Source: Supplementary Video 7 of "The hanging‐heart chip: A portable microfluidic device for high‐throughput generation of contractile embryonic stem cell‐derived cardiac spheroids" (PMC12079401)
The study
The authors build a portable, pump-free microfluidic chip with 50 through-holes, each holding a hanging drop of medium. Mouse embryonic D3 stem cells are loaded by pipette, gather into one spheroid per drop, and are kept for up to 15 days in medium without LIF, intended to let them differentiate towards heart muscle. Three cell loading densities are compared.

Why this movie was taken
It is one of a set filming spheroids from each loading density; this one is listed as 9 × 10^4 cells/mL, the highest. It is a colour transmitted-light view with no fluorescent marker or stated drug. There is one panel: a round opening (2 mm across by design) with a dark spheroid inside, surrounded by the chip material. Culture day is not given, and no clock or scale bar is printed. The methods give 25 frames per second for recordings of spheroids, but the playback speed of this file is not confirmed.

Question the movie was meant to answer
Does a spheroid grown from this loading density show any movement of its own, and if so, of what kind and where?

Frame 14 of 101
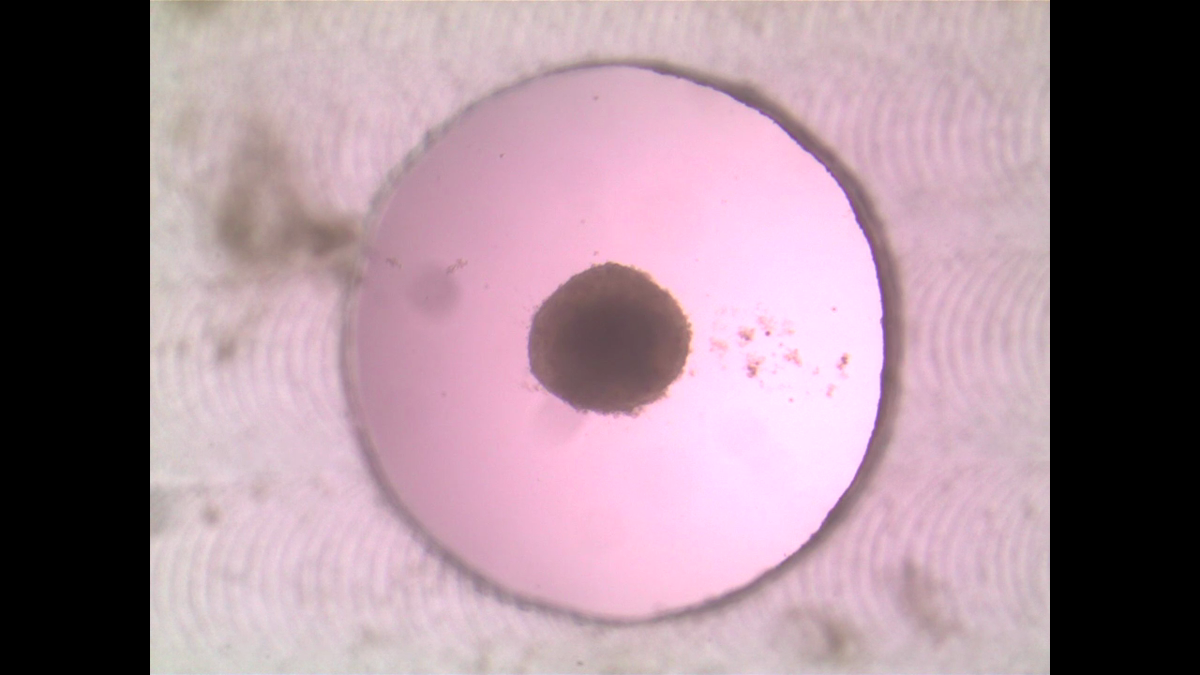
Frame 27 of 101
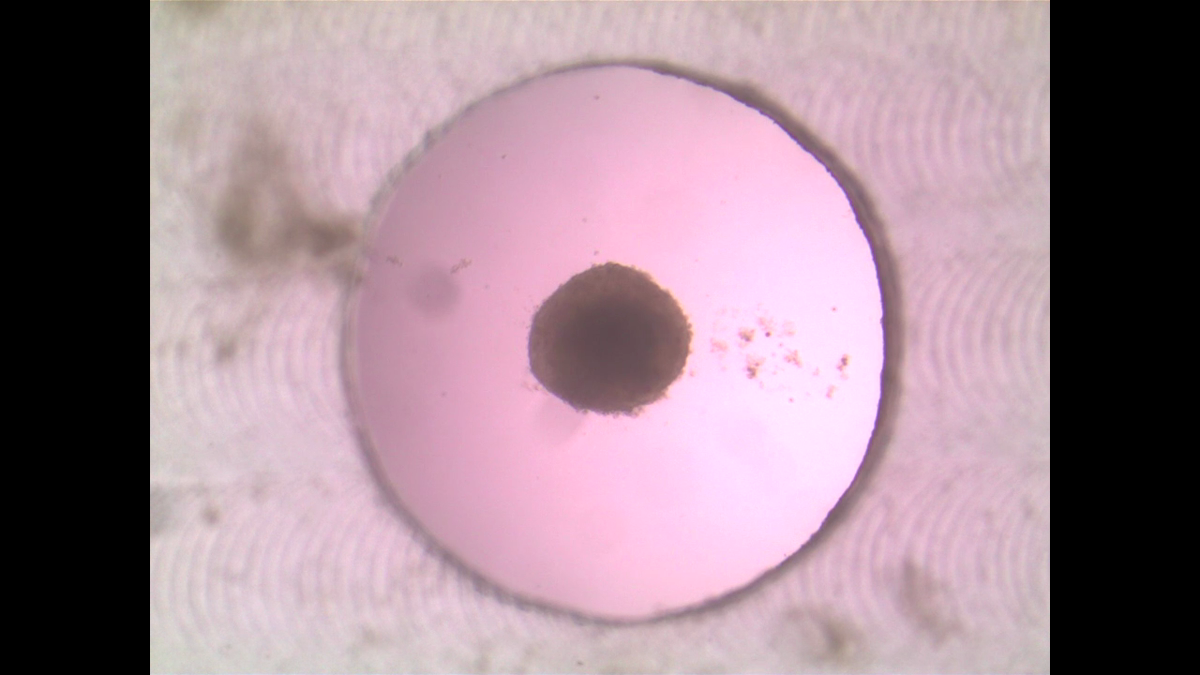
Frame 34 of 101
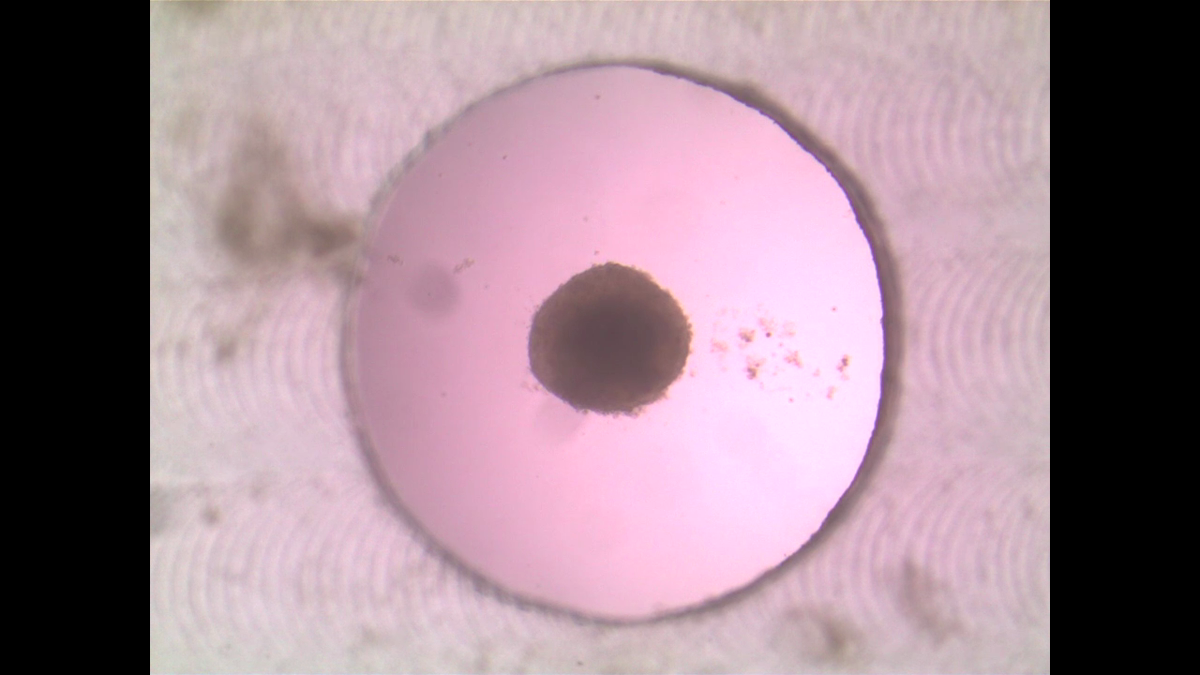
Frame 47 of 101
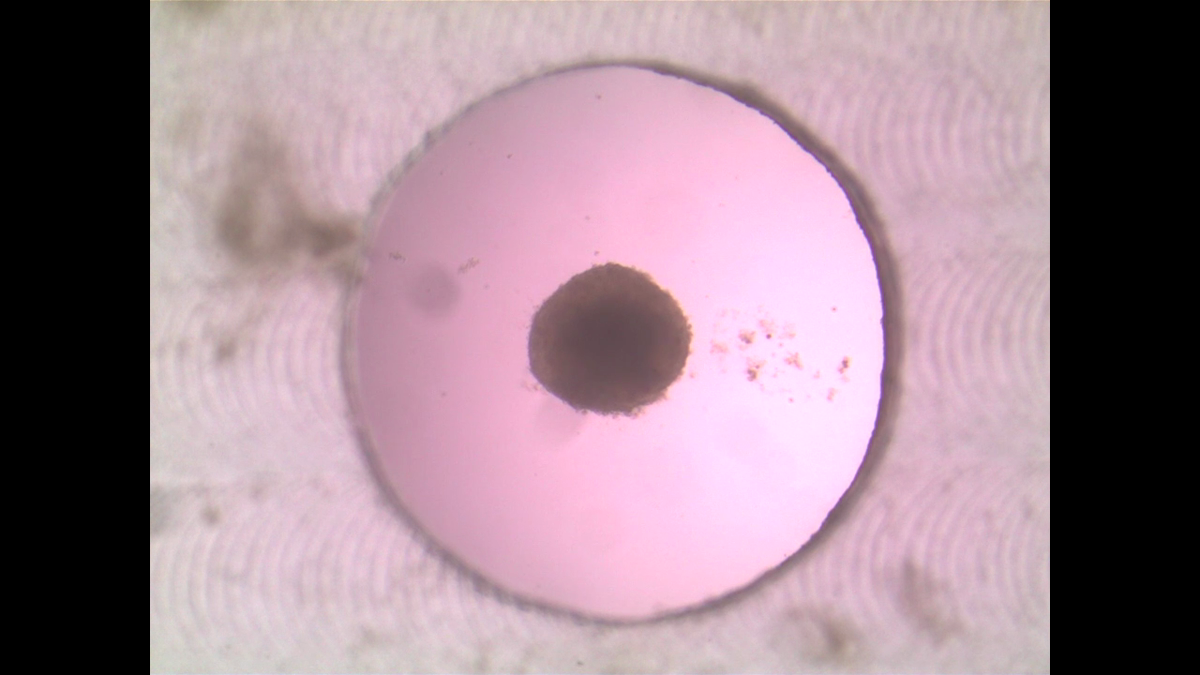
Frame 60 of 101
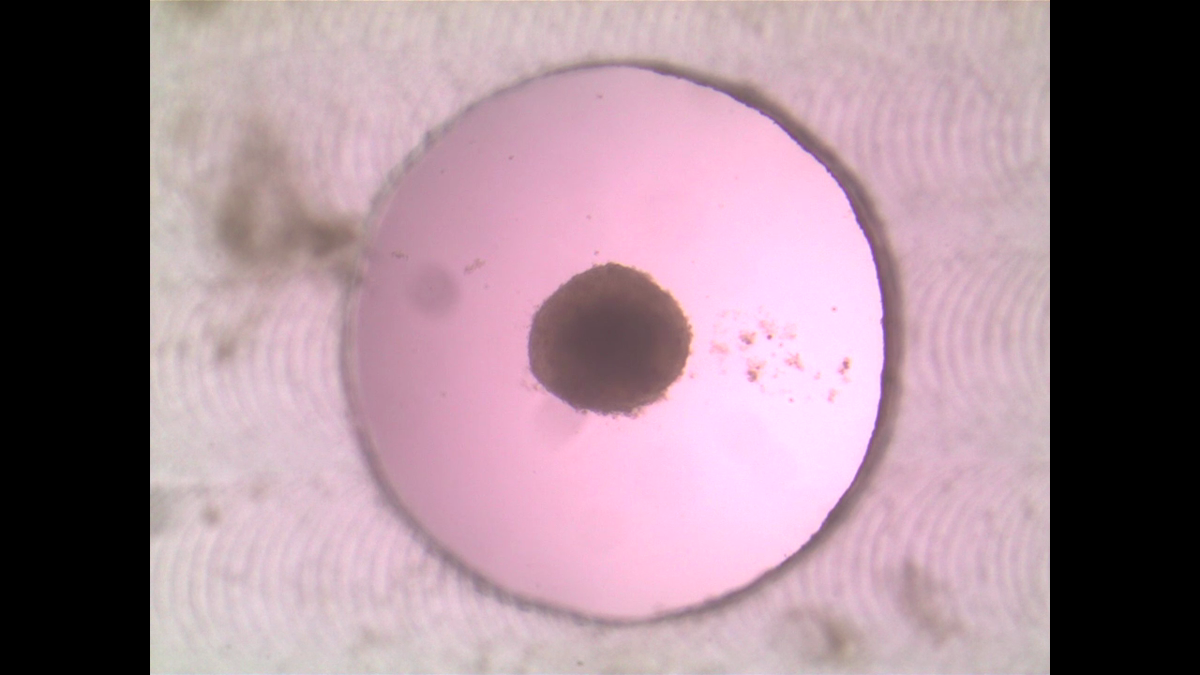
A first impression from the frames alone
The clumps rock in the direction opposite to that expected from suction by a contracting rim. Seen (measured in the notes): when this rim draws in by about 1 µm, the loose clumps move 2-3 µm away from the spheroid, while the chip wall stays still. Established: fluid beside a retracting surface tends to follow it, and a cell or matrix tether would pull the clumps toward the spheroid. Both predict the opposite sign, and the clumps move further than their supposed driver. Inference: the tissue may shorten sideways and thicken along the optical axis, pushing medium outward under the spheroid or dimpling the nearby free surface. Alternatively, drop oscillation may drive both motions. The sign of the coupling is the best clue to whether muscle is the motor.

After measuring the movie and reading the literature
Debris beside a beating spheroid rocks with it
In one movie, loose debris beside a spheroid grown for heart muscle rocks outward as the nearest edge shifts inward and sideways, yet in step with the lower edge, so the apparent wrong-way coupling may only reflect which part of an unevenly moving surface is compared.

What was not tested comes first. There is no side view, calcium signal or blocker, so what moves the debris is inferred, and the main claim concerns one spheroid in one movie.

The sign the first reader saw is real. In 44 of 48 large debris moves the radius of the facing rim changes the opposite way, while the wall is at chance, 25 of 48. Debris rocks by about 2 µm and the facing rim by 0.5-0.9 µm, half a cycle apart.

What does not follow is that a contracting surface must be repelling the debris. The facing rim slides along its own edge more than it draws in. The bottom and lower-left rim move in the same direction as the debris in 46 of 48 moves each. The prediction that a tether pulls inward assumed attachment at the nearest edge. A link to the lower surface predicts the sign seen.

Such a link is my best explanation, but only at about even odds. For it, the debris rocks almost as a sheet out to near the wall, and well-tracked free particles elsewhere do not rock. Against it, no strand is visible, debris moves 2.5-4 times as far as the visible lower rim, the pieces nearest the spheroid rock less than those farther away, and the slow drift of the debris is strained rather than rigid. Displaced medium remains a serious rival.

Sideways shaking is unlikely: one disturbance at frames 36-38 moved spheroid and debris the same way. That is a single event and does not exclude vertical oscillation.

The sign does not generalise. In s003, where beats are sharp and the silhouette shrinks, debris moves toward the spheroid with the adjacent lower-left rim. In s008, nearby debris moves weakly opposite to the active rim and fades with distance, as return flow would. In s011, a beating patch is present and debris does not follow, but it lies far away, so this is a weak negative. The opposite sign thus repeats in 1 of 3.

The rhythm is near the sampling limit, and which half is contraction is only suggested.

The paper's five figures and the text read give beating ratio, rate and patchy muscle markers, not debris motion. Supplement images could not be opened. The nearest paper opened, PMC7033479, pools spheroid motion in all directions. What is left as new is small: a measured sign and amplitude for debris beside one beating spheroid.

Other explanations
1. Medium displaced by out-of-plane thickening or return flow, about 38%. FOR: s008 debris near the active rim moves opposite to it (r about -0.75) and fades with distance; it needs no unseen strand. AGAINST in the main movie: no fading toward the wall and no rocking of free particles elsewhere, though their height is unknown. The deciding test, a side view with tracers, cannot be run here.
2. Whole-drop oscillation or stage shake, about 4%. AGAINST: the single disturbance (1 event, frames 36-38) moved spheroid (about -1 px) and debris (-1.2 px in x) the same way with the wall nearly still; free particles do not rock. A vertical mode is not excluded by one sideways event.
3. Registration, compression or focus artefact, about 3%. AGAINST: wall at chance (25 of 48), opposite signs around one rim, still static dots.
4. Debris contracting by itself, about 5%. AGAINST: near-rigid motion in phase with the rim. Not excluded without calcium imaging.

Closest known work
PMC7033479 (opened, passages read): the nearest. Cardiac spheroids from hanging drops or non-adhesive wells, spontaneous contraction near 1-2 Hz, video motion analysis of the entire spheroid with all directions pooled. Same: beating spheroid measured by video. Different: human iPSC cells; no debris or direction of coupling in the passages read.
PMC5618030 (opened, passages read): moving-pixel tracking of beating organoids, cropped to the spheroid; no surrounding particles in those passages.
PMC6272923 (opened by keyword only, no match for beating, debris, particle, contract or motion): same culture geometry.
PMC12079401 (source, opened): same movies; ratio and rate only.
Left as new: only the measured sign and size of debris motion relative to different parts of the rim. Seven searches returned no match; that is limited to titles and abstracts.

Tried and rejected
Sideways drop oscillation as common driver: not supported, on one disturbance event and non-rocking free particles. 
Rigid rotation of debris about the spheroid: fitted centre off the spheroid, residuals 0.4-0.5 px. 
Waveform skew to name the contracted phase: inconclusive in frames 3-33. 
Visible strand: none. 
Static dots as refraction control: unusable. 
My first s011 comparison was unsound: its main signal came from one window that neighbours did not support. Repeated with 152 windows, a beating patch is found near (700,370) and debris near (420,470) does not follow it (r 0.3 or less), but it is about 300 px away. 
Several faint particles in a check (contrast below about 8) were poorly tracked and are not used as evidence; two of them, at (721,205) and (693,261), had r near -0.4 and remain unexplained.

